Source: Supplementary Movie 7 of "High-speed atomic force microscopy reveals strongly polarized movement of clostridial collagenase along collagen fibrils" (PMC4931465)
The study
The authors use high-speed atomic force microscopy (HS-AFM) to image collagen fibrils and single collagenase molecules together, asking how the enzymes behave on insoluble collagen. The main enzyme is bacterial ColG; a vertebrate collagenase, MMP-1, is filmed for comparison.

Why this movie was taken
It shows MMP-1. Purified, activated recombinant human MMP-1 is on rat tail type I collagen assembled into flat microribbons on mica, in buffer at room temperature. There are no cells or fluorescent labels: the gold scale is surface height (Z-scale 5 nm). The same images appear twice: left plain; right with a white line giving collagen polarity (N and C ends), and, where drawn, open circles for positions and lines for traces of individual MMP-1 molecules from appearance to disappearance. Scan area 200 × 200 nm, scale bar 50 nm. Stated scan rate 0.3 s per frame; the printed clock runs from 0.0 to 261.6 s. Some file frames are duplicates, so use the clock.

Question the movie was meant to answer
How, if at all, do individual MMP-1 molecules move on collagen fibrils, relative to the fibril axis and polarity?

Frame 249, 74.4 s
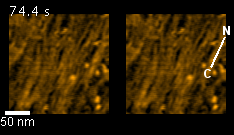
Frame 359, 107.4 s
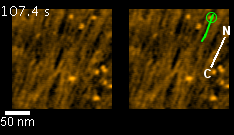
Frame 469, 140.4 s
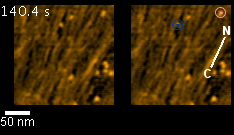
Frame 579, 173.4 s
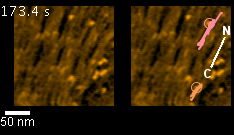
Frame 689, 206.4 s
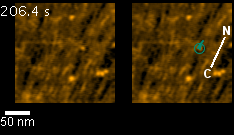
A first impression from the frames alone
One patch of collagen repeatedly catches MMP-1 over nearly two minutes. Seen: within about 10-15 nm of the place where a molecule held from 145.8 to 168.0 s, an unmarked spot sits at 89.4 s, traces begin at 96.0 and 104.4 s, another trace already running at 111.6 s has its N-side end, and a new trace begins at 205.2 s. The notes linked only the hold and the 205.2 s arrival. Molecules starting there at 96.0, 104.4 and 205.2 s all then ran about 50-60 nm toward N. Inference: a loosened helix, a matching binding sequence or a cleaved end could be a high-affinity landing site; recapture of the same enzyme is an alternative.

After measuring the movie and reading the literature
Busy collagen patch not shown to be special
A small area of collagen where several MMP-1 spots appear is real in this one film, but with 3 to 5 of 31 marked arrivals, and two other places with 4 each, it is not shown to attract the enzyme more than elsewhere.

MMP-1 must find and cut collagen packed in fibrils. If one small piece of collagen caught enzyme after enzyme, that could mark a weak point. The first reader proposed such a piece.

Limits first. This is one ribbon in one film. No inactive or domain-deleted MMP-1 was filmed, so no cause can be tested. I did not run a scan over freely placed disks.

The spots are there. The film is registered to the collagen. One molecule, pink, sits at the patch from 145.8 to 168.0 s. Marked molecules first appear 9, 8 and 4 nm away at 96.0, 104.4 and 205.2 s, and these three run 49-50 nm toward N. An unmarked spot is 10 nm away at 89.4 s; a trace begun at 110.4 s is 16 nm away and runs toward C. Pink also returns beside the patch at about 188-197 s.

Catching is not shown. The other 4 of 4 marked arrivals leave within 1-4 kept frames. Of 71 spot-frames there, 58 fall in pink's period; without it the patch is near the map mean.

The patch is not shown to be special. It holds 3, 4 or 5 of 31 starts within 15 nm, depending on the centre. Two other places hold 4 each. Start-centred scans give P=0.29-0.79 at that radius. Some areas get more visits, though faint fixed features may inflate them.

Against my reading. A fixed disk at the patch gives P=0.003-0.028, but it was chosen after the fact. The disk with 5 starts is the fullest compared. Visits reach the 88-95th percentile at two thresholds, and automatic starts are 6 vs 1.2 at the strictest. Starts are clustered overall against a uniform ribbon (P=0.002-0.006), less so against smoothed density (0.04-0.08), and not within the visited hull.

Possible re-detection. A spot stands about 50 nm N-ward on the same line just before 96.0 s, and pink is 64 nm N-ward 0.6 s before 205.2 s. I infer shuttling, but precursors are no commoner than chance over all starts (10 of 31 vs 32%).

Place on the fibril. The patch lies at a step in the 66.5 nm banding; all starts together show no significant preference (P=0.12-0.16).

Source. Supplementary Fig. 6 shows matching traces and a trajectory with the hold and return; the text calls the motion random. I read no discussion of repeated landing places, and searches found no direct match.

Verdict. Events partly confirmed; a special attracting patch is not supported, and a weak preference is not excluded.

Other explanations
1. Special high-affinity patch (loosened helix, sequence or cleaved end), about 15%. For: 5 of 31 starts in the best-placed disk, visits at the 88-95th percentile at looser thresholds, 6 vs 1.2 automatic starts at the strictest, the 22 s hold and the return. Against: 4 of 4 other marked arrivals left within 1-4 kept frames, 2 other places have 4 starts each, scan P=0.29-0.79, and the spots spread 16 nm across the fibril. No sequence, damage or affinity measurement exists.

2. The D-band step favours pausing or landing, about 10%. For: the height map has a 66.5 nm period, and the patch sits where height steps up from the lower zone to a higher zone on its C side; Supplementary Fig. 3 calls the high zone overlap. Against: over 31 starts P=0.12-0.16 for phase, no significant Rayleigh period, few starts at equivalent edges.

3. Recapture of one enzyme as the sole cause, about 5%. For: the 96.0 and 205.2 s sequences. Against: two spots are present at once at 110.4-111.0 s, and the general precursor test is null.

4. Drift or stray bright pixels: rejected for the marked starts. The bump is stable, and three of four starts score LoG 2.0-2.2 (bump median 2.2); the 96.0 s start scores only 1.4.

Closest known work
- PMC4931465 (source; the only paper opened): same molecules and trajectories, including the hold and return. Left over: counting arrivals by place, which gave no demonstrated special site, so nothing is claimed as new.
- Fluorescent MMP-1 tracking, the source's main-text ref. 20 (not opened; not returned by my searches; known only through): bidirectional stepwise motion with two classes of pause. Same: MMP-1 pausing on fibrils. Whether it maps repeat landings is unchecked.
- PMC10006499 (not opened; search extract only): AFM of MMP-1 on single tendon fibrils, comparing susceptibility.
- PMC2925882 (not opened; search extract only): strain protects fibrils from MMP-8; bears only on the loosened-collagen idea.
- Searches for hot spots and periodic buckling returned no direct match.

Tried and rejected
- Drift and duplicate-frame artefacts: rejected.
- Axial periodicity of starts (Rayleigh, 34-80 nm): nothing significant.
- D-band phase preference: P=0.12-0.16.
- General excess of precursor spots before starts: none, 10 of 31 vs 32% null.
- Automatic track starts near the patch: 4 vs 1.8-2.2 expected at two thresholds, 6 vs 1.2 at the strictest, including pink's fragments; other areas score higher at the middle threshold.
- Ring detection gives false duplicates on crowded traces, so starts were curated by hand.
- ColG start clustering was not corrected for split tracks.
- Visit maps may count faint fixed features as visits.
- Only every second frame was available, so single-frame visits may be missed.
- Not run: free-centre scan, local null for the two precursor events, any enzyme-variant control.

